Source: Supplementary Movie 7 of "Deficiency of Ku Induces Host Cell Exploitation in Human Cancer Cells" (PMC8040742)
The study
The authors film human cancer cells in culture to see how cells behave towards their neighbours in relation to the DNA-repair protein Ku (Ku70/Ku86). They use HCT116 colorectal cancer cells with conditional deletion of Ku70, and DAOY cells, a line from a desmoplastic cerebellar medulloblastoma.

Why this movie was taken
It is part of the description of DAOY cells, examined for comparison with the HCT116 cells. The cells carry a lentiviral membrane-targeted EGFP (Palm-EGFP, green) and were selected with puromycin; no Ku70 knockdown is mentioned for this movie. Left panel: phase contrast; right panel: the same field with green fluorescence overlaid. The orange arrow marks a cell the authors follow, which they call mitotic-like; they call the large cell with it a giant cell. Images were taken every 4 min in sessions of 48 h; the printed clock (h:min:s) runs from 00:00:00 to 37:36:00 in the usable frames. Scale bar 25 µm. File number and content match the caption; no movie number is printed in the frames.

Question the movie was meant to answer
How do the marked cell and the cells around it behave and interact over time?

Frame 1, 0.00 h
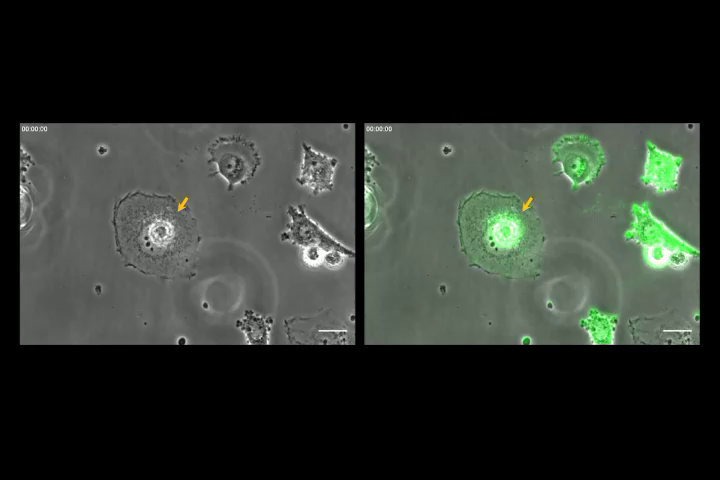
DAOY medulloblastoma cells are adherent and migratory: they spread on actin-driven lamellae, pull on adhesions, and round up to divide or when they die or detach. Ku70/Ku86 is best known for binding broken DNA ends for repair, but this movie makes no stated change to Ku. It asks how these cells treat their neighbours, including whether one cell can sit on, enter or leave another. Palm-EGFP is anchored to membranes by its lipid tail, so it outlines the cell surface and internal membranes; it does not report Ku or division.

At the start the cells are sparse and in different states. The giant cell is spread very thin, roughly 75 µm across, with a ruffled margin. At its centre lies a round, phase-bright body with stronger Palm-EGFP, apparently the arrowed mitotic-like cell. One frame cannot tell whether it is on top of the giant cell, inside it, or the giant cell's own thick perinuclear region, and no chromosomes are labelled to prove mitosis. Nearby cells are smaller, some with knobbly edges, and their label varies, probably through differing transgene expression. Two rounded bodies touch the elongated neighbour; the weakly labelled, granular one may be dying.

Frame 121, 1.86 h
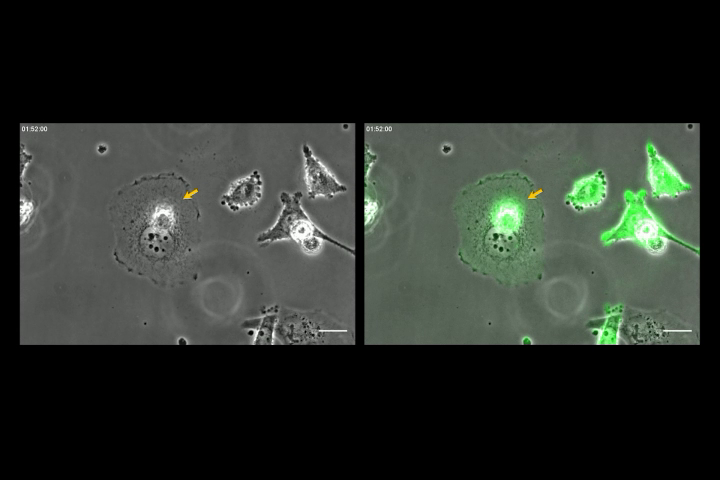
The bright body and the giant cell's nucleus are shifting apart. Over the first hour the body slides off-centre and uncovers a large, smooth-edged compartment holding several dark, rounded spots, most simply an enlarged nucleus with prominent nucleoli. The phase-bright, Palm-EGFP-rich mass now sits beside it, so it is not the nuclear bulge itself. This favours a separate, thicker cell riding on or lodged in the giant cell, though a dense perinuclear membrane store is not excluded. It has not divided. Meanwhile the giant cell lengthens, its lamella advancing on the side the body moved toward.

The neighbour above rounds within 16 min, respreads over about an hour with knobby protrusions, then contracts again. It forms no daughters, so this is probably cycling between actomyosin contraction and adhesion rather than mitosis. The elongated cell becomes three-armed with a thin tail, and the brighter rounded body shifts from its edge to overlap it; whether above or inside is unclear.

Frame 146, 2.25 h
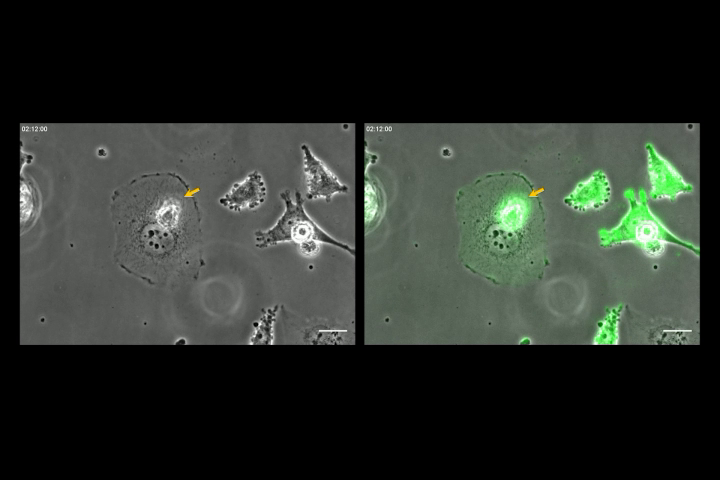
The marked body keeps moving away from the giant cell's nucleus, gradually travelling about 8 µm in 20 min toward the upper lamella while the nucleus and most of the outer margin barely move. Body and nucleus still touch. This strengthens the case for a separate cell, perhaps crawling over the giant cell on its own cortex and adhesions, although the giant cell's cytoskeleton could also be carrying an internalized cell or dense membrane compartment. The body becomes slightly oblong along its path and shows no cleavage furrow, so division is still not supported.

The giant cell stays flat, with only local edge ruffling, suggesting that its adhesions hold while this cargo or passenger moves. The knobby neighbour remains contracted. The three-armed cell sharpens its upper arm into narrow projections and keeps both round bodies attached. At the lower border, the Palm-EGFP-bright cell loses its flat extensions and pulls into a narrower, knobby shape, probably by actomyosin retraction.

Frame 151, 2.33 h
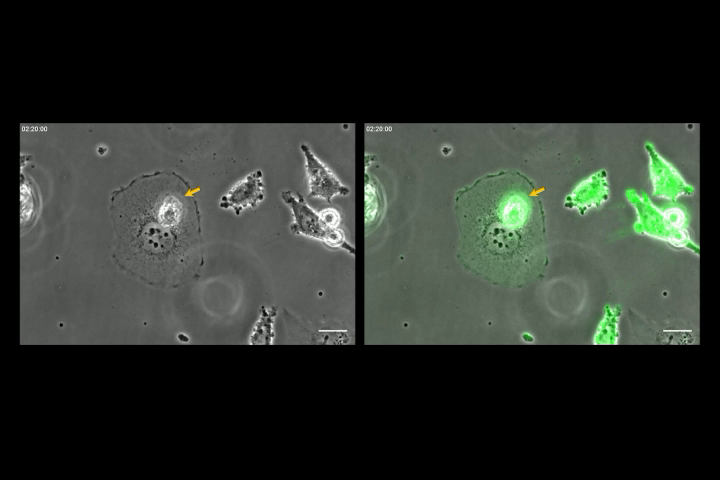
The three-armed cell releases one of its adhesions and snaps into a simpler, front-to-tail shape. Within 8 min the arm facing the giant cell collapses to a knob, leaving a faint Palm-EGFP streak where it lay, probably retraction fibres or membrane torn off at old adhesions. The speed fits tension on the cytoskeleton recoiling once the grip fails, rather than gradual shrinkage. The upper arm and thin tail still hold, so the cell is now stretched between them.

Both rounded bodies shift over 20 µm with the cell, so they are physically attached. The upper one, previously overlapping the cell, now protrudes beyond its edge, which favours surface attachment over enclosure, though exit from a pocket is not excluded.

The marked body barely advances, slowing beside the giant cell's nucleus. It becomes a smoother, clearly bounded oval, further supporting a separate cell, on top or inside, but still shows no cleavage furrow. The giant cell's margin only rounds slightly.

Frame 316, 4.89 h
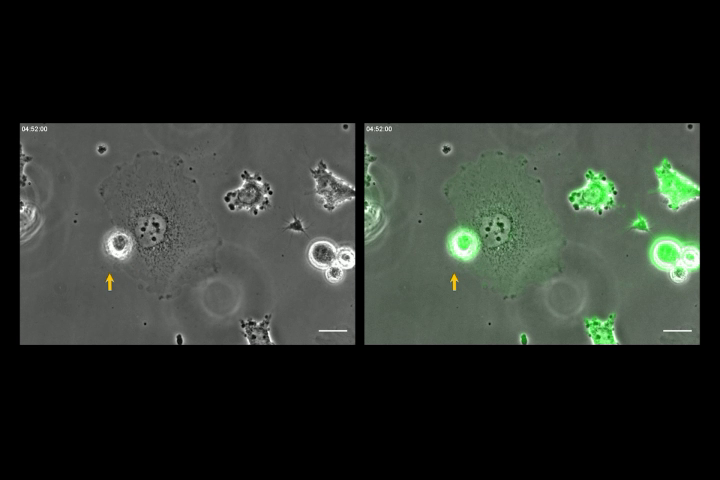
The marked body starts circling the giant cell's nucleus, and the nucleus itself is turning the same way. After lingering on its upper side until about 3.2 h, the body moves clockwise beside and partly over the nucleus, then below it, reaching the opposite flank by 4.9 h, just over half a turn. The nucleoli keep their pattern but swing about 100° clockwise since 2.3 h, so the nucleus rotates as a whole; it had begun before the body set off, so the body's orbit need not be what starts it. The giant cell's own cytoskeleton, through dynein or actin flow, could turn the nucleus and perhaps help carry the body.

Meanwhile the body rounds into a compact, phase-bright sphere. Its arrival at the giant cell's margin, apparently protruding beyond it, favours a separate cell on the surface or leaving a pocket. Rounding fits mitotic entry but also weak adhesion, and I see no furrow. The giant cell spreads further, so its adhesions tolerate this traffic.

The elongated cell loses its side arm, draws its remaining arm into a long, thin process, then rounds up between 4.0 and 4.5 h, perhaps for mitosis. A small Palm-EGFP-rich fragment, probably severed from that process, remains behind and then extends spikes, so it likely retains working actin. Both round bodies stay attached.

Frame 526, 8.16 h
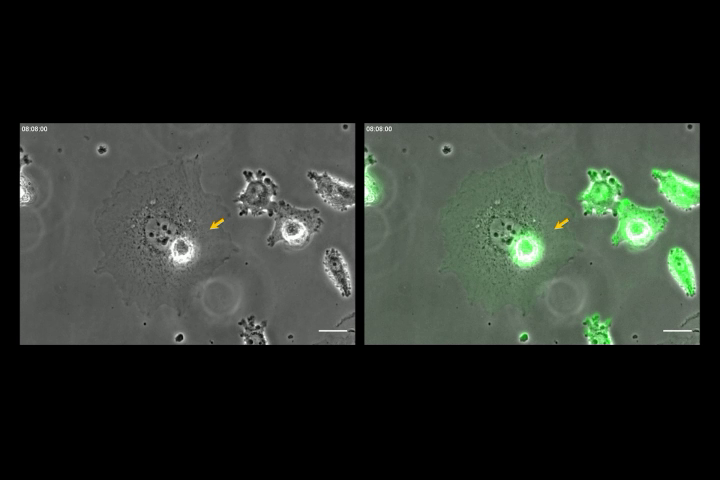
The marked body goes on orbiting the giant cell's nucleus clockwise, covering about three-quarters of a turn: up the flank it had reached, along the upper margin by 6.5 h, then down the other side until it partly covers the nucleus at 8.2 h. Its speed of about 1 µm/min suits crawling or actin-driven carriage. The nucleus turns roughly another 100° the same way, and keeps turning at 30–40° per hour at 6–7 h, when the body is 45–50 µm from its centre and clear of it. Rotation therefore does not need direct contact, which points to a cytoskeletal drive within the giant cell. The nucleus stays round and is overlapped rather than indented, which favours a cell riding on top, though this view cannot exclude enclosure. The body stays round to slightly oval for over 3 h without a furrow, so ordinary mitosis is unlikely; weak adhesion or mitotic arrest remain possible. The giant cell broadens.

The elongated cell respreads by 6.5 h without clear daughters, so its rounding was probably not mitotic. Its spiky fragment disappears where the cell's new tip points, so it was perhaps tethered and recovered, not severed. One attached body leaves and spreads into a spindle: it was a living cell, not a dying one. The other stays over its flattened partner, repeating the giant cell's arrangement.

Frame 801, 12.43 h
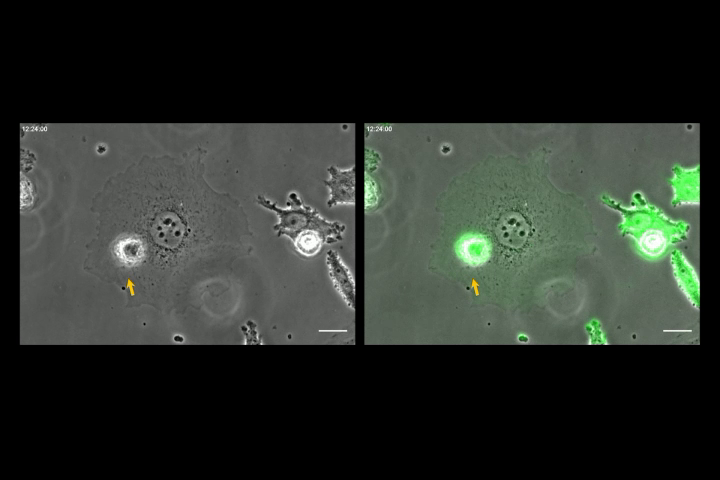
The marked body stays mobile and now passes over the giant cell's nucleus on a tighter path, still moving clockwise. It slides across the nucleus's lower part, lies largely over it from about 9.5 to 10.4 h, emerges on the other side before 11 h, then repeats the lower pass, ending clear of the nucleus at 12.4 h. That last stretch, at roughly 1 µm/min, fits crawling or actin-driven carriage. After the crossing the nucleus is still round and its nucleoli reappear in the same pattern, so a passenger on the upper surface is the best reading; a soft internalized cell is not excluded. The nucleus is far from still: it turns by nearly half a turn clockwise, and its fastest stretch, about 60° per hour after 11.5 h, comes with the body 40–48 µm from its centre. That again favours a drive inside the giant cell over simple dragging by the body. No furrow or daughters appear, further weakening ordinary mitosis.

The giant cell remains flat, with only local edge remodelling.

The knobby neighbour spreads into the body-bearing cell, and by 12.4 h their border is unresolved, probably overlap, though fusion is possible. Only one flat-cell nucleus is clear there, so my earlier "round body over a flattened partner" may instead have been one cell with a thick centre.

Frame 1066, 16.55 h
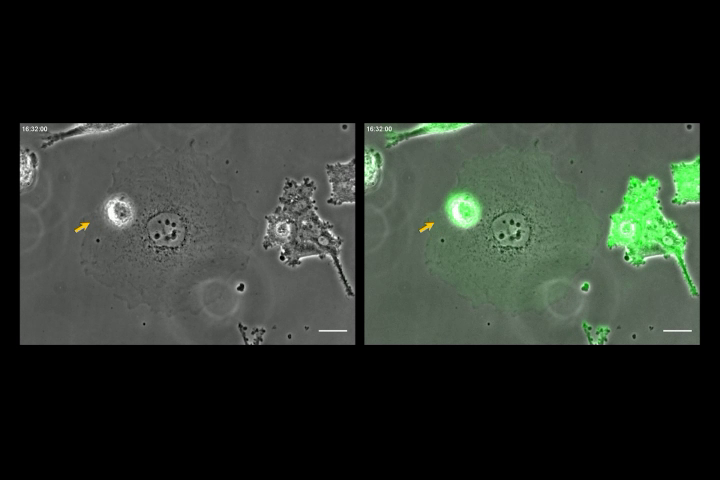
The marked body now runs a full lap around the giant cell's nucleus and about a tenth of another, again clockwise. It covers roughly 0.7–1.5 µm/min, fastest on the final stretch. Such persistence suggests organised circular movement rather than random crawling. The nucleus keeps turning the same way, by a little over a third of a turn. It slows to about 20° per hour between 13.5 and 15.9 h, with the body mostly 30–40 µm from its centre, and speeds up to about 60° per hour after 16 h as the body swings farther out, so its speed does not simply follow the body's nearness. Nuclear rotation in other cells can be driven by dynein or actin flow, so the giant cell's cytoskeleton may turn the nucleus and also help carry the body; a rider's traction could still contribute. The body stays spherical, without a furrow, and the giant cell keeps its broad spread.

In the neighbouring group, the spindle cell, now showing two nuclei, joins the flat cell. The round body migrates around their edge, then flattens into a smaller ring within the sheet: respreading, or possibly enclosure. Its independent movement makes my "one cell with a thick centre" alternative less likely.

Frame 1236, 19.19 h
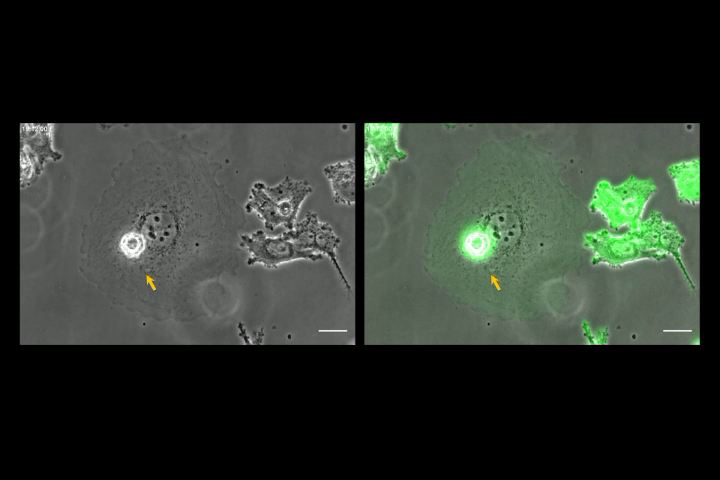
The marked body completes about five-sixths of another lap around the giant cell's nucleus, always clockwise. It slows to about 0.6 µm/min on the upper flank, speeds to nearly 2 µm/min down the next side, then overlaps the nucleus from below. The nucleus also turns clockwise, by rather more than a quarter turn, more slowly than the body. About half of this turn comes after 18.2 h, as body and nucleus come together; the nucleus also lengthens slightly. That could mean the two push on each other here, but similar rotation rates earlier with the body well clear mean the giant cell's cytoskeleton could be turning both. The deformation weakens my "rider on top" argument from an unchanged nucleus, leaving enclosure open. The body still has no furrow.

The neighbouring sheet separates. A Palm-EGFP-bright mass pulls away from two dimmer, still-joined cells, taking the ring with it, so at least this boundary was overlap or adhesion rather than fusion. The bright mass shows what look like two nuclei, each with a dark nucleolus, and the ring, now about 13 µm across, lies between them. The ring is therefore not that cell's nuclear region; a vacuole or a shrinking enclosed body fits better than simple respreading.

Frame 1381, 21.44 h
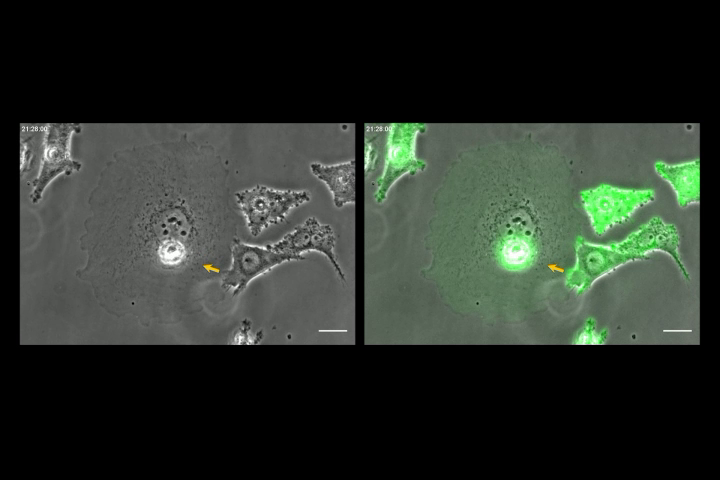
The marked body makes another five-sixths of a clockwise lap around the giant cell's nucleus, then nearly stalls. It covers about 40 µm in some 24 min up the first flank, slows along the top, speeds down the far side at roughly 1.5 µm/min, and creeps at 0.2–0.3 µm/min below the nucleus after 20.7 h.

The isolated nucleolus swings from the nucleus's top to its lower side, about 0.4 turn. It moves at some 70–80° per hour during that fast descent and drops to about 10° per hour as the body stalls after 21 h. This match suggests that body and nucleus share a drive here, through actin flow, microtubule motors or the body's traction. It cannot say which drives which, and the nucleus has turned nearly as fast with the body well away. The stalled body is slightly broader and less concentric inside, perhaps flattening, but shows no furrow or daughters.

The Palm-EGFP-bright neighbour loses its last bridge to the joined pair by 21.1 h, confirming that this contact was reversible adhesion. It still carries the ring, now small and dark inside like a vacuole. One of the pair extends a lamella toward the giant cell; the pair stays joined.

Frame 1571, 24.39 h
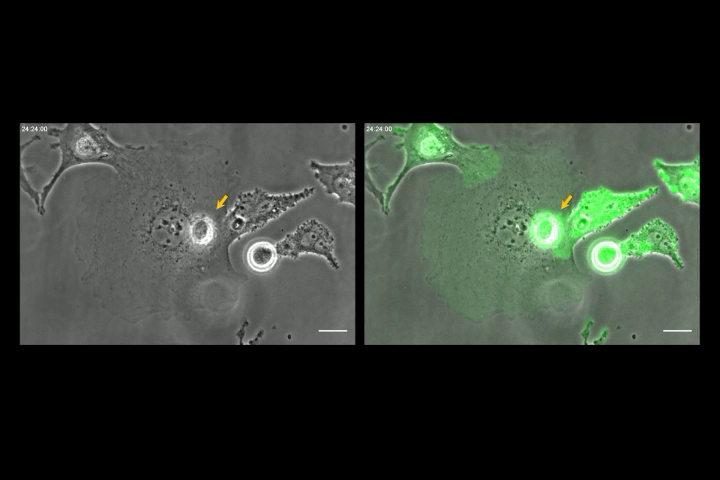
The marked body breaks out of its nuclear orbit and shows that it can travel alone. It leaves the giant cell's nucleus after 21.9 h, runs at about 1.5 µm/min to near the giant cell's upper margin, some 75 µm away, then returns at 0.6–0.9 µm/min to the nucleus's opposite flank. It stays round or oval, so my suggestion that the stall was flattening was wrong. The nucleus goes on turning, at 40° per hour or more, as the body moves off, and slows to about 10–15° per hour only after 22.8 h. That is compatible with a fading contribution from the body, but also with the giant cell's own drive weakening, since rotation earlier continued with the body far away. Riding on top or enclosure both remain possible. From 23.4 h the body lengthens and shows an elongated central band, perhaps a metaphase-like plate or just its changed shape; no furrow follows.

One of the joined pair rounds up between 22.4 and 22.9 h and stays spherical, still attached to its partner. Mitosis is likely but undivided so far. Meanwhile, two Palm-EGFP-bright neighbours extend thin lamellae that overlap the giant cell, one reaching the marked body's side, so its margin does not exclude them.

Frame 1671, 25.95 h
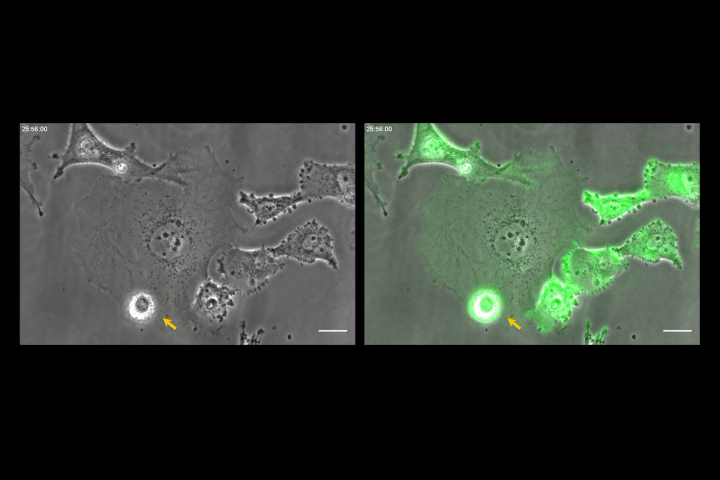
The attached cell that rounded at 22.4–22.9 h enters cytokinesis, giving the movie a clear mitosis for comparison. Its surface blebs strongly as it becomes two-lobed at about 24.8 h, probably under cytokinetic contraction, and two bright lobes are joined by 25.2 h. They flatten over the next half hour, one first, and then no border shows between them, so whether they have fully separated is uncertain. Furrowing came about 2–2.5 h after rounding, whereas the marked body has stayed rounded for most of 20 h undivided. Its elongated central band is gone, so my metaphase suggestion is unsupported.

The marked body leaves the giant cell's nucleus again, travelling about 80 µm at roughly 0.6–1.4 µm/min to its lower margin, while the nucleus turns less than 20°. Its exposed position favours a rider, not conclusively.

The Palm-EGFP-bright neighbour pulls apart into two cells, each with its own nucleus: they narrow to a neck from 24.8 h and lose their last thread by about 25.7 h. The half carrying the small dark vacuole-like ring advances a lamella the way the marked body went; the knobby half stays behind. They were probably two overlapping cells, though a two-nucleated cell tearing itself apart is possible.

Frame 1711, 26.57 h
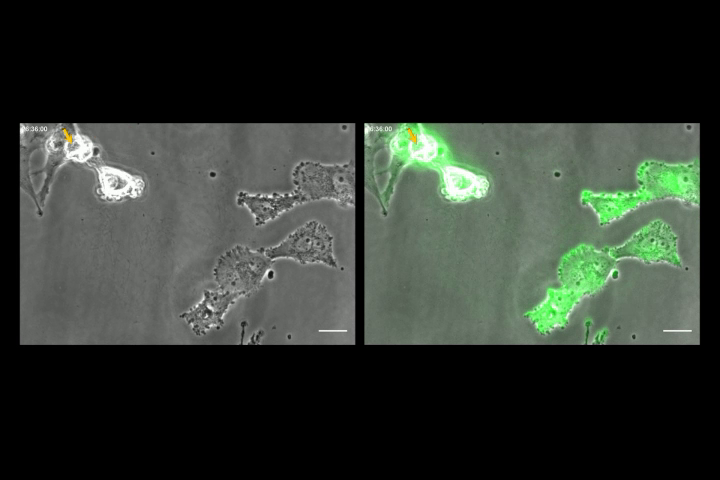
The giant cell abruptly loses its grip on the substrate. Within one 4-min step its broad sheet collapses into a blebbing mass against the upper neighbour, whose overlapping lamella probably served as the anchor. The marked body ends up there too, over 100 µm away, so it was almost certainly dragged along rather than crawling. This suggests tension recoiling after many adhesions failed together. Other cells stay spread, arguing against a general disturbance; the body's earlier traction at the margin may have contributed, but the trigger is not visible.

The giant cell's large blebs give way to many small ones, then mostly subside by 26.57 h as it smooths into a teardrop. That fits cortical contraction after detachment, though early death is not excluded. The marked body stays a separate sphere beside it and lies over the neighbour by 26.46 h, so it is a separate cell, now outside the giant cell, undivided. The neighbour then loses its far arm and retracts, carrying both.

My claim that the giant cell's adhesions tolerate this traffic held only until now.

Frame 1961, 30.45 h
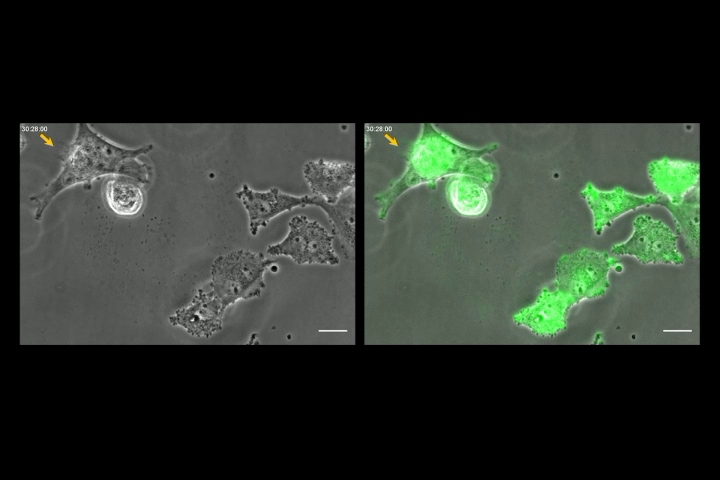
The giant cell survives its collapse for some hours, then shows signs of lytic death. It loses its bridge to the neighbour and its surface blebs by 27.2 h and stays a smooth, tense, phase-bright oval until about 29.7 h. Over the next half hour its bright rim loses more than half its extent, its interior turns granular, and a clear, smooth-edged dome balloons out past the neighbour's arm, close to 35 µm across by 30.5 h. Loss of refractile content with a clear balloon suggests a leaky membrane torn from its cortex, not a lamella; a giant reversible bleb is not yet excluded. The neighbour's arm had touched the cell from about 28 h, but nothing shows that it was the cause. Specks with faint Palm-EGFP where the giant cell once lay are probably torn adhesions and membrane.

The marked body stops being a sphere more gradually. Between 26.7 and 27.5 h it loses its halo and widens slightly, from about 24 to 27 µm, beside a smaller granular ring; by 27.9 h it has no edge. From 28.1 h the neighbour shows a pale nucleus with one dark nucleolus next to a granular, Palm-EGFP-rich area. The neighbour had a nucleus and such a ring before the body arrived, so flattening, entry and fusion all remain possible. I see no division.

The cell that rounded and furrowed is now one flat cell with two nuclei and no visible border, so its cytokinesis probably failed. It parts from its old partner by 29.8 h.

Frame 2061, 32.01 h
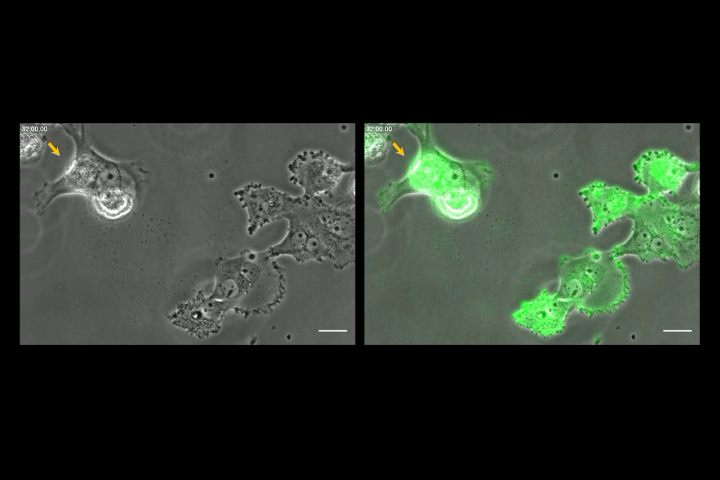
The neighbour moves onto the giant cell, which no longer moves on its own. The clear balloon reaches well past the neighbour's arm as a smooth arc, about 38 µm across by 30.7 h, and then holds, while the contents stay granular and dulled. A bleb from a working cell would be expected to retract within minutes; this one has lasted two hours, so lytic death is now the better reading. The neighbour's nucleus travels roughly 15 µm toward the remains, drawing out an upper arm behind, and in the last 10 to 15 min its central region overlaps them. Crawling by the neighbour, or its pulling on an object stuck to its arm, would explain this; the remains shift by about 10 µm. The overlap does not show which lies above.

The marked body still has no boundary of its own. The Palm-EGFP-rich area moves with the neighbour's centre, beside the pale nucleus with its dark nucleolus, so flattening, entry and fusion stay unresolved; I see no division.

Among the other cells, the two-nucleated flat cell beside a bright cell spreads a broad, knobby-edged lamella, so it remains motile after its probably failed division. Two dim cells further along close their gap into a sheet, again favouring contact.

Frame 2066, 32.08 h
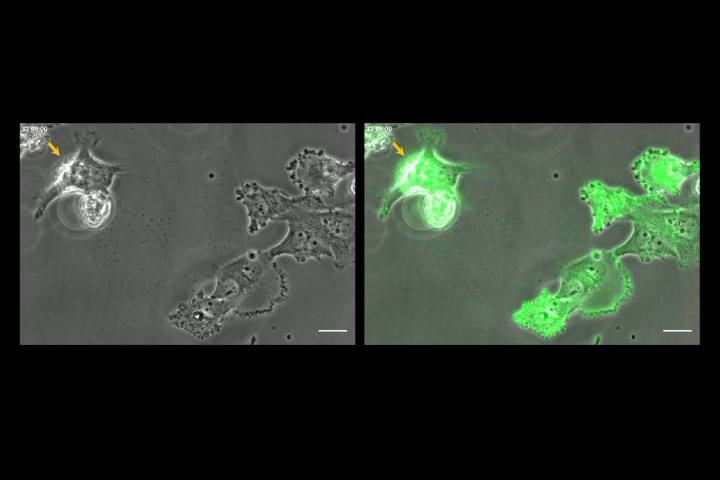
The neighbour contracts abruptly and jerks the giant cell's remains with it. Within 8 min its fan-tipped arms shrink to narrow spikes, leaving faint Palm-EGFP streaks, probably retraction fibres, and its body becomes thicker and brighter at one edge, as when adhesions fail under actomyosin tension. The remains shift about 15 µm in the same step, so the two were mechanically linked.

The clear balloon, already present, swings from the far side of the granular contents to the near side below the neighbour, and is now seen free of overlap, roughly 45–50 µm across. The contents do not clearly shrink; they only looked wider when the neighbour lay over them. Swinging as a unit fits a limp membrane sac around a dead or dying cell, with the faint marker in it fitting a thin membrane over little internal membrane. No viability marker confirms this.

The marked body still has no separate outline. The other cells barely change, arguing against a general disturbance.

